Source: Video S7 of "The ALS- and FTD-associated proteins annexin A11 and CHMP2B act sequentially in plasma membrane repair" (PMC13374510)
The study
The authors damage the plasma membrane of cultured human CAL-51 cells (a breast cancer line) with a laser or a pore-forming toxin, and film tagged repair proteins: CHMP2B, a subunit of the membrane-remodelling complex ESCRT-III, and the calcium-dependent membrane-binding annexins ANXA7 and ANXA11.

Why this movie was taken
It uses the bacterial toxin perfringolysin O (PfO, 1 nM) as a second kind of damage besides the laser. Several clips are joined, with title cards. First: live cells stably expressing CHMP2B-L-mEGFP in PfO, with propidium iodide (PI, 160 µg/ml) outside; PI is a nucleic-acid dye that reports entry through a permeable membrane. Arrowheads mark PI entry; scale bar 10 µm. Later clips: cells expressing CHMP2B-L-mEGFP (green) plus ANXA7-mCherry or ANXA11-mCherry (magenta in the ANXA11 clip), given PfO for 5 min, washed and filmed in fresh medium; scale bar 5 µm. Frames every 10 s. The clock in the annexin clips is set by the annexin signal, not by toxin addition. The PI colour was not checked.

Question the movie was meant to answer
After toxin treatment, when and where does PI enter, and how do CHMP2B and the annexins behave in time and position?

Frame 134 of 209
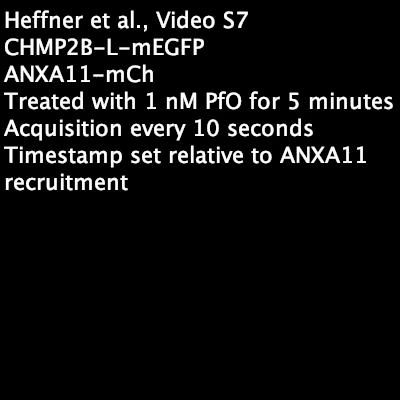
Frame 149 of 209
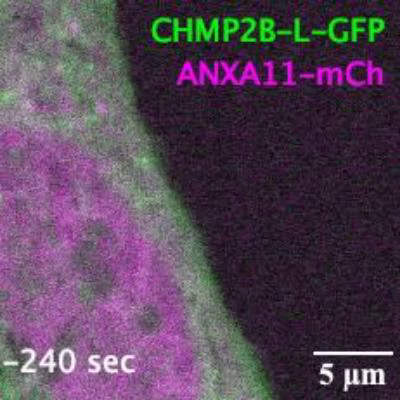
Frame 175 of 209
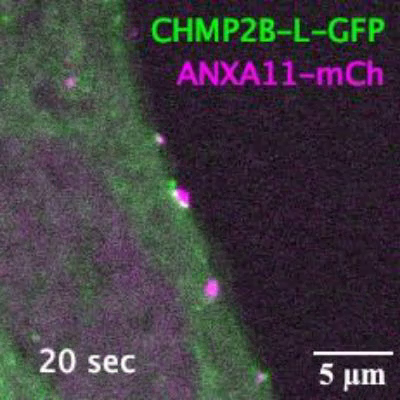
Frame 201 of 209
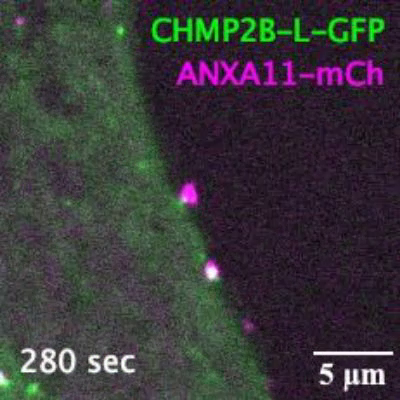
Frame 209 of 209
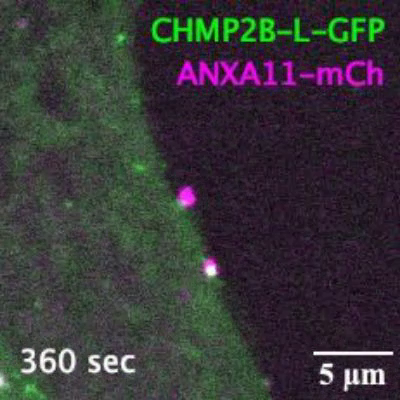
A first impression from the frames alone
ANXA11 stays in an outward bulge after CHMP2B shrinks to a trace at its base. Seen: ANXA11 appears nearly alone at 0 s. CHMP2B then occupies only the cell-facing side and falls to a trace by about 230 s, while ANXA11 stays bright in a rounded bulge, roughly 1 µm across, to 360 s. Known: ESCRT-III can act at necks of membrane budding away from the cytosol, annexin binding normally reverses when calcium falls, and ANXA11 has a low-complexity region that can form condensates. Inference: the bulge may be a stalled or already cut bud in which ANXA11 is trapped with calcium, or a gel-like ANXA11 plug that no longer needs ESCRT-III. Either would separate the end of ESCRT-III action from annexin release.

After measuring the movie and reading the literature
Annexin bulge outlasts the ESCRT protein beside it
At one of two long-lived toxin-damaged spots on a human cell, the annexin ANXA11 stayed in a small outward bulge for over two minutes after most of the repair protein CHMP2B had gone, an order that the source paper's own figures also show.

What could not be tested comes first: whether the bulge has been cut from the cell, whether its ANXA11 exchanges, and whether calcium is raised. The movie has no membrane dye, bleaching experiment or calcium reporter, so every cause below is inference.

What is seen holds up. At the brightest edge site ANXA11 appears at 0 s with no CHMP2B above threshold. CHMP2B follows in 10-20 s, peaks at 30-60 s as a cap on the cell side, then falls; from 190 s to the end 1-14% of its peak is left, depending on the threshold, and ANXA11 is as bright at 230-290 s as at 30-60 s. The ANXA11 centre moves to about half a micrometre outside the local edge. Cytosolic green is nearly flat and a neighbouring site keeps CHMP2B, so bleaching is not the cause. ANXA11 is clipped, so I claim persistence only.

The behaviour is not general. It occurs at one of two long-lived ANXA11 sites in this clip; the other keeps about 70-75% of its CHMP2B. Smaller annexin puncta vanish, and in the ANXA7 clip both proteins are at background by about 70 s. Of three annexin laser clips, one shows the order (S5 rescue), one the reverse (S3 ANXA11) and one keeps both (S3 ANXA7). Mean laser traces in Figs 3E and 4E also show ANXA11 falling with or before CHMP2B.

The source paper supplies the likely explanation and examples. Fig. 6C prints this site to 90 s. Figs 4C and 4G show ANXA11 bright and CHMP2B faint at 265 and 320 s after laser. Fig. S7I shows annexin left after CHMP2B fades, then suddenly lost; S7J puts loss near 80% of puncta in six minutes, and its legend says some were not released. CLEM shows a plug on a protrusion still joined to the cell. The site here is best read as one of the unreleased puncta. Its small movement (0.22 µm net from 60 to 360 s) suggests a tether, but a cut vesicle stuck to the cell would look the same. A condensate holding it is compatible with the paper's hexanediol and LCD data and untested.

The nearest outside work I opened, on annexin A2, reports a release control beyond ESCRT-III, calpain cleavage. What is left as new is a narrow lead: one toxin site retained for over 130 s after most CHMP2B had gone. The authors' 44 tracked ANXA11 puncta could settle how often this happens.

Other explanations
(1) Gel-like ANXA11 plug holding itself there: overlaps with the account above, so its probability is not additive; about 30% as main cause of retention. For: ANXA11 assembly is blocked by 1,6-hexanediol and needs its LCD, and EM shows an electron-dense plug. Against as sole account: EM plugs are ~268 nm while the bulge looks 1.2-1.5 µm (blurred). Untested. (2) Continuing leak with high local calcium and ordinary exchange, about 10%: no dye or calcium reporter in this clip, so not excluded; the paper finds permeability restricted before CHMP2B arrives, in other cells. (3) CHMP2B leaving the focal plane while ANXA11 stays, about 7%: single plane; the weak base spot remains and partly returns at 270-280 s, which a focus change could also give. (4) Bleaching, registration or compression artefact, about 3%: green cytosol is stable and the nearby site keeps CHMP2B in the same frames.

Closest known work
PMC13374510 (source; opened): same site, same order in Figs 4C, 4G and S7I, same extrusion and release model; does not comment on the late retained bulge. PMC6491720 (Sønder 2019; passages read): ANXA7 with ALG-2 enables ESCRT-III-mediated shedding of ANXA7-positive membrane after laser injury; CHMP4B, not CHMP2B; no ANXA11 retention in the passages read. PMC11398502 (Williams 2024 preprint; passages read): annexin A2 scab, shedding over 5-10 min, calpain cleavage favours release and dominant-negative VPS4 lowers it; so annexin release has a control beyond ESCRT-III, for another annexin. PMC13486606 (Ngo 2026; passages read): sorcin links ANXA11 to ALIX and ESCRT-III; no late ANXA11 bulge in the passages read. PMC7409186 (annexin A6 cap) seen in search only. Left as new: only the long (over 130 s) retention at this one toxin site.

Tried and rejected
Brightest-pixel tracking jumped within the clipped blob; replaced by fixed regions and several thresholds. First scale-bar search failed, redone. The earlier statement that the ANXA7 site faded by about 160 s was by eye; measurement puts both proteins at background by about 70 s and the statement is corrected. A small-spot tracker locked on to cell background; replaced by local-maximum tracks, which also split one site into duplicates, so they are used only for lifetimes. Green ring round the bulge set aside as probable compression halo. Cut detector unreliable on noisy clips. Late centroid offsets rest on weak green. ANXA11 kinetics not used because of clipping.

